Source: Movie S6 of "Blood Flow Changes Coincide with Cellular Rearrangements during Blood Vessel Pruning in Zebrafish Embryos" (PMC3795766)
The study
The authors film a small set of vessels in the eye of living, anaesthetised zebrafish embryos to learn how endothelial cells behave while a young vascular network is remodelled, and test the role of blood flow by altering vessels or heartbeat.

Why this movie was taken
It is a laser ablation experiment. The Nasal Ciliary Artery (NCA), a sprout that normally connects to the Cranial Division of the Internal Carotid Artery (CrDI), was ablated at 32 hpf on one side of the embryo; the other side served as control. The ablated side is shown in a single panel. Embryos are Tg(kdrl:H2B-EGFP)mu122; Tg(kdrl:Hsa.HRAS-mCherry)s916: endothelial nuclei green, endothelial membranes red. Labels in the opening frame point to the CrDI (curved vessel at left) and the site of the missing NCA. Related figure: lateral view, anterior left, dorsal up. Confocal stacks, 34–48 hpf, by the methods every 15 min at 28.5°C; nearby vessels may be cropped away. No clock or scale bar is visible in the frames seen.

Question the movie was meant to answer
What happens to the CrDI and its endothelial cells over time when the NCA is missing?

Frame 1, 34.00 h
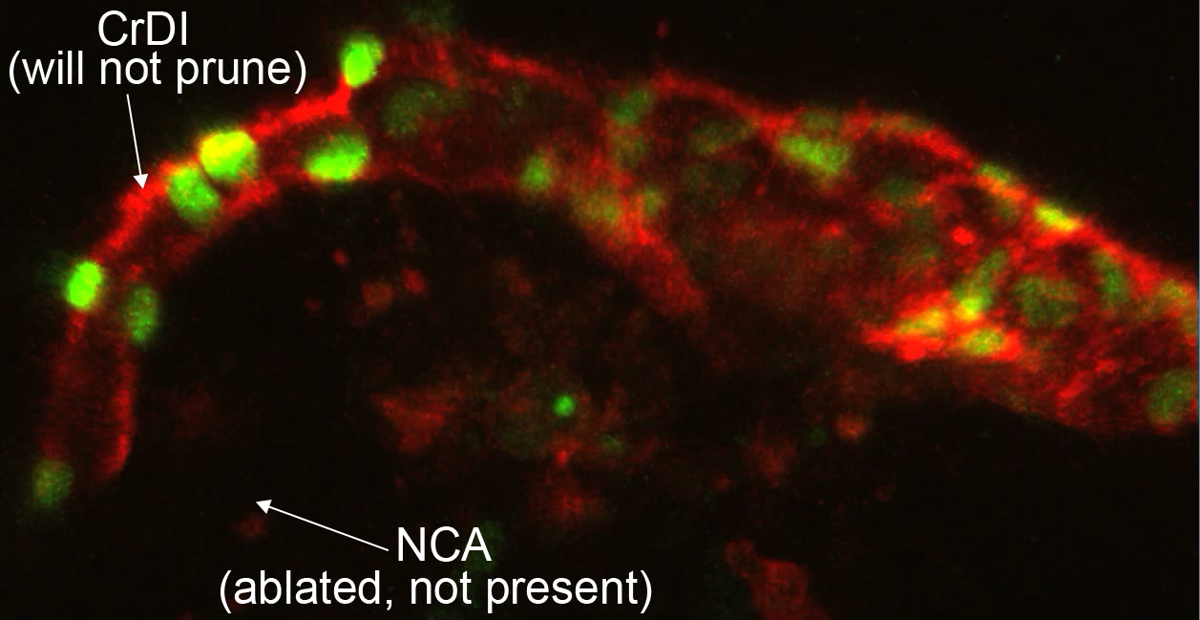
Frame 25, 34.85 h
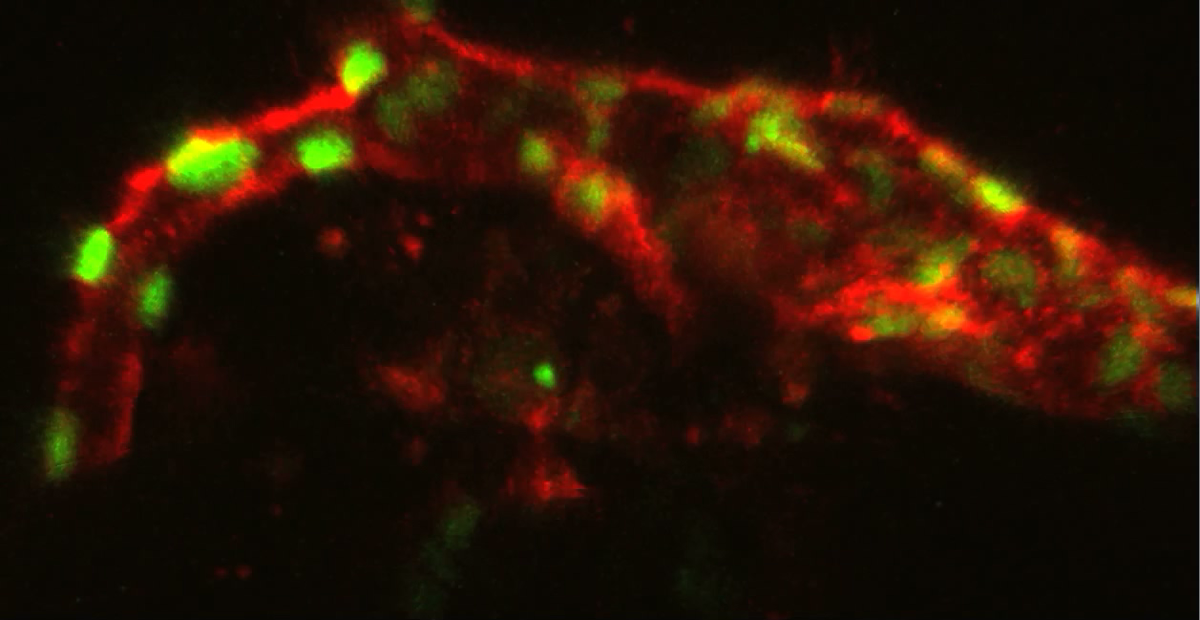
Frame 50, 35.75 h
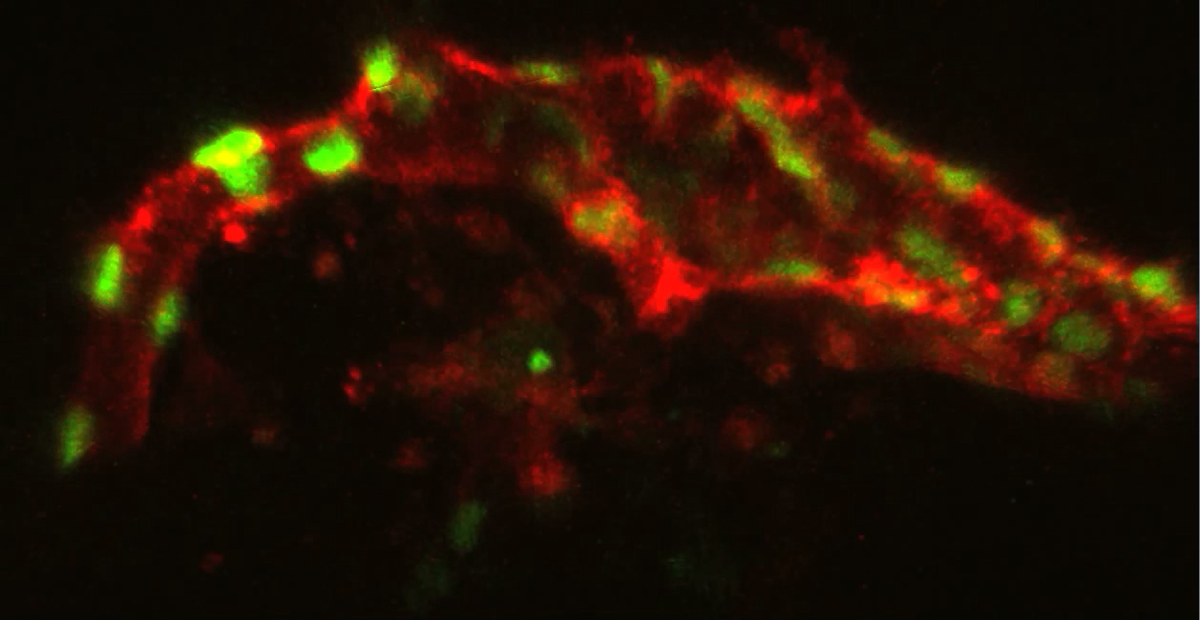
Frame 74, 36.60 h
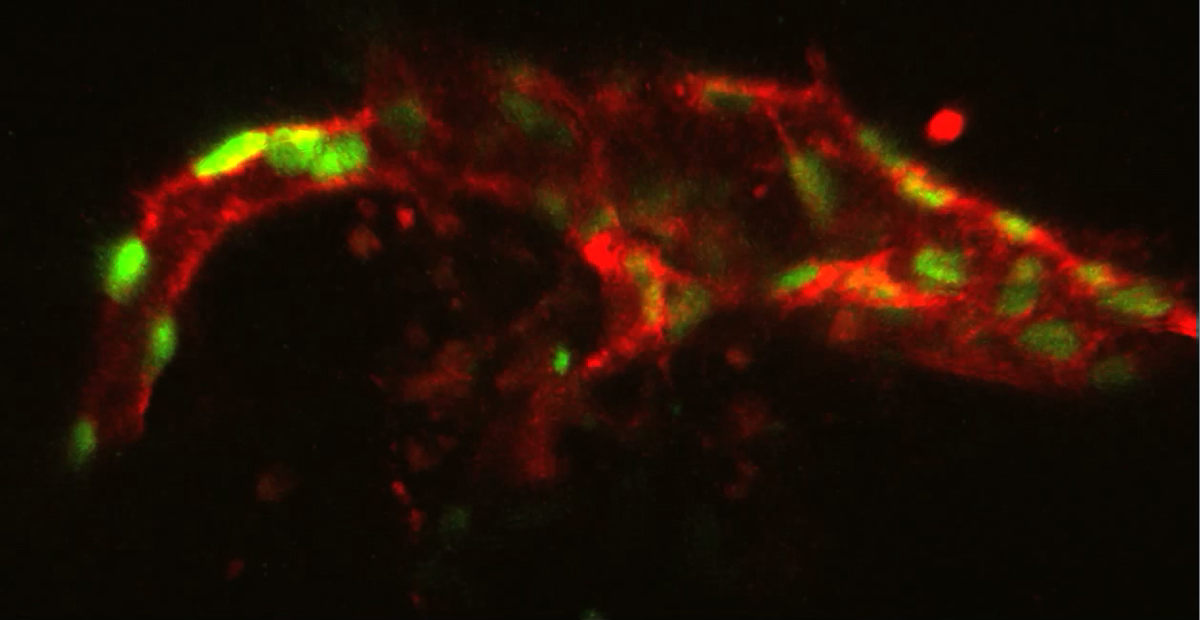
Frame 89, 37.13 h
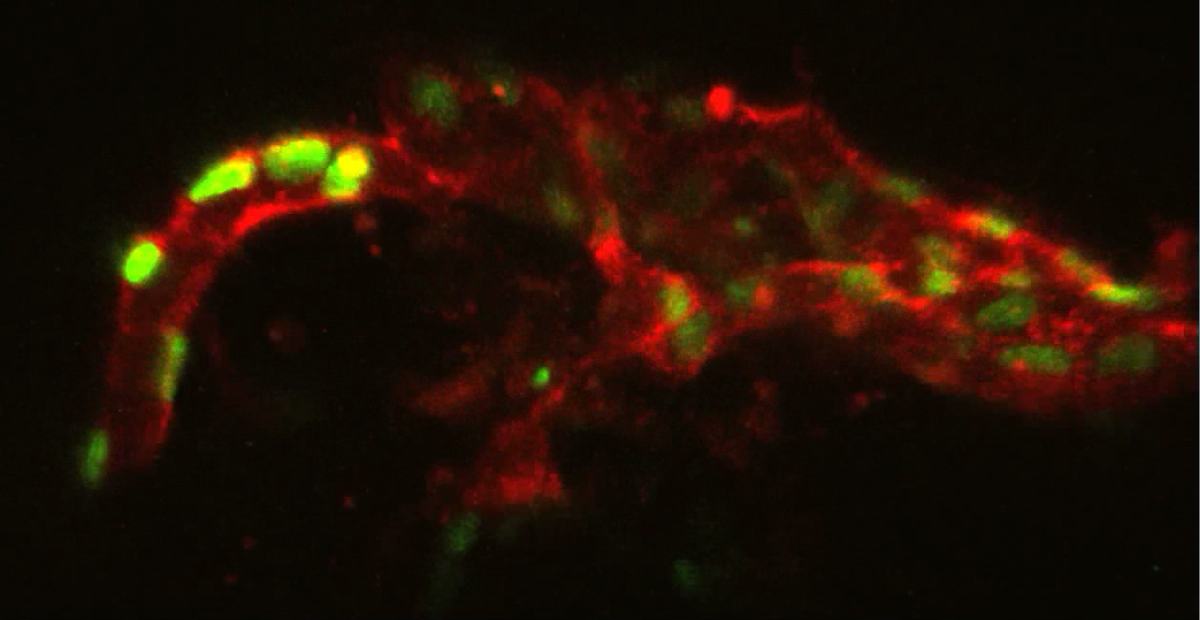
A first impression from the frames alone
The surviving CrDI may lose endothelial cells from the segment in view before it thins. At 34 h six endothelial nuclei can be counted from the upper limb to the dorsal end of the arch: two in the limb, a close pair, a posterior one and a dorsal junction nucleus. The dorsal junction nucleus fades between 35.8 and 36.4 h. The inner-wall limb nucleus moves down the limb and is lost from the segment by about 38 h. From about 40 h only four or so nuclei line the same stretch, and the clear narrowing of the arch comes after 41 h. This qualifies my statement that the segment keeps its cells. In established work, pruning proceeds mainly by endothelial cells migrating into neighbouring vessels. My inference is that the CrDI underwent a partial, non-completed version of this, with cells leaving from both ends and fewer cells then sharing the circumference. Loss from the imaged depth could explain either disappearance.

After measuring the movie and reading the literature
Surviving vessel's apparent cell loss is not shown
In one embryo, two cells seem to leave a surviving eye vessel before it narrows, but one sat on a side branch that fades from the displayed view and the other slid along the vessel wall, where a cell is still seen at the end, so loss of cells from the vessel is not shown.

What cannot be tested comes first: there are no three-dimensional stacks, no control side and no second ablated embryo. Everything below is one vessel in projection. Within it, neither of the two claimed losses is shown to be a loss from the CrDI wall.

The movie holds about 31 acquisitions stretched to 400 frames. The six nuclei described are there, with a seventh lower in the limb. The dorsal nucleus sits on a spur. Between frames 50 and 87 its signal falls from 201 to 7 and the spur membrane falls from 240 to 33, while the arch stays bright. Figure 4C, with the same nuclear pattern and more depth, shows the spur to be the base of a broad branch with nuclei at 34 and 39 hpf, and the Methods say that nearby vessels were cropped away. One result goes against a simple depth account: the membrane returns at frames 112 and 137 without this nucleus. The cell may have moved along the branch; its fate is unknown.

The inner-wall nucleus does slide down the limb, its distance from the outer nucleus doubling from 69 to 144 pixels by frame 112. It is not lost at 38 h: it is found at 16 of 16 acquisitions to frame 199, and its fading tracks that of the neighbouring ventral nucleus (rho 0.82) and, later, the limb membrane (0.83, n=8). After frame 199 a nucleus in that wall is clear at 8 of 15 acquisitions and weak or absent at 7, so its identity at the end is inferred. Figure 4C shows it at 39 and 41 hpf, and shows two limb nuclei, the arch pair and the posterior nucleus at 48 hpf.

The narrowing is real: mostly 68-90 pixels early, about 65 mid-movie, about 50 after frame 237, with noisy outliers. The upper limb did hold one nucleus fewer from frame 112, before the late step, which is the part of the claim that survives. Net loss from the vessel, and any causal link to narrowing, are not shown.

In Movie S4 one normally pruning CrDI is emptied of nuclei in its middle as it thins; here the three arch nuclei and the outer one persist.

The nearest paper is the source itself, which describes emigration and death only in normal pruning and persistence after ablation. Migration-driven pruning is well established elsewhere. What is left as new is a single-vessel hint of narrowing without shown net cell loss, its cause untested.

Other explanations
1) Partial pruning, cells leaving from either end (about 12%). For: a junction nucleus that may have moved dorsally, an inner nucleus moving ventrally, fewer nuclei in the upper limb during f112-f199, before the late narrowing step. Against: inner nucleus still in the limb at f199; five positions filled at 48 hpf in Fig. 4C; three arch nuclei and the outer one persist.
2) Turnover: inner cell left and another took its place (about 5%). Fits the gap f237-275; no net loss either way.
3) Death of the spur cell (about 3%). For: red-only globules along the arch. Against: no green fragments seen, but a 26-min effective interval could miss them.
4) Bleaching alone: rejected for the spur, since neighbouring arch nuclei stayed at 206-221; contributes late.

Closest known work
Nearest: PMC3795766 (opened), same vessel: emigration and death in normal pruning, persistence after ablation; it does not track cells on the ablated side. PMC3419171 (passages opened): 37/45 nuclei of pruned midbrain segments move to neighbours; completed pruning, other vessels. PMC4401640 (passages opened): regression by migration, polarity against flow; flow is not visible here. PMC6294260 (passages opened): upstream migration in venous, not arterial, ISVs. PMC11392406 (search abstract only): aortic narrowing by cell shape change. Left as new: only a single-vessel hint of narrowing without shown net loss.

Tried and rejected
Skeleton width: threshold-dependent. An automatic late-limb blob search picked off-wall or other nuclei at f224, 275, 287 and 312, so the in-wall peaks there are from checks. A newcomer or division near the limb at f199-237 (182,334; 233,309; 231,290) could not be placed in the wall and is neither counted nor excluded. Return of the spur nucleus with its membrane was tested and not found. A check failed on a missing module.

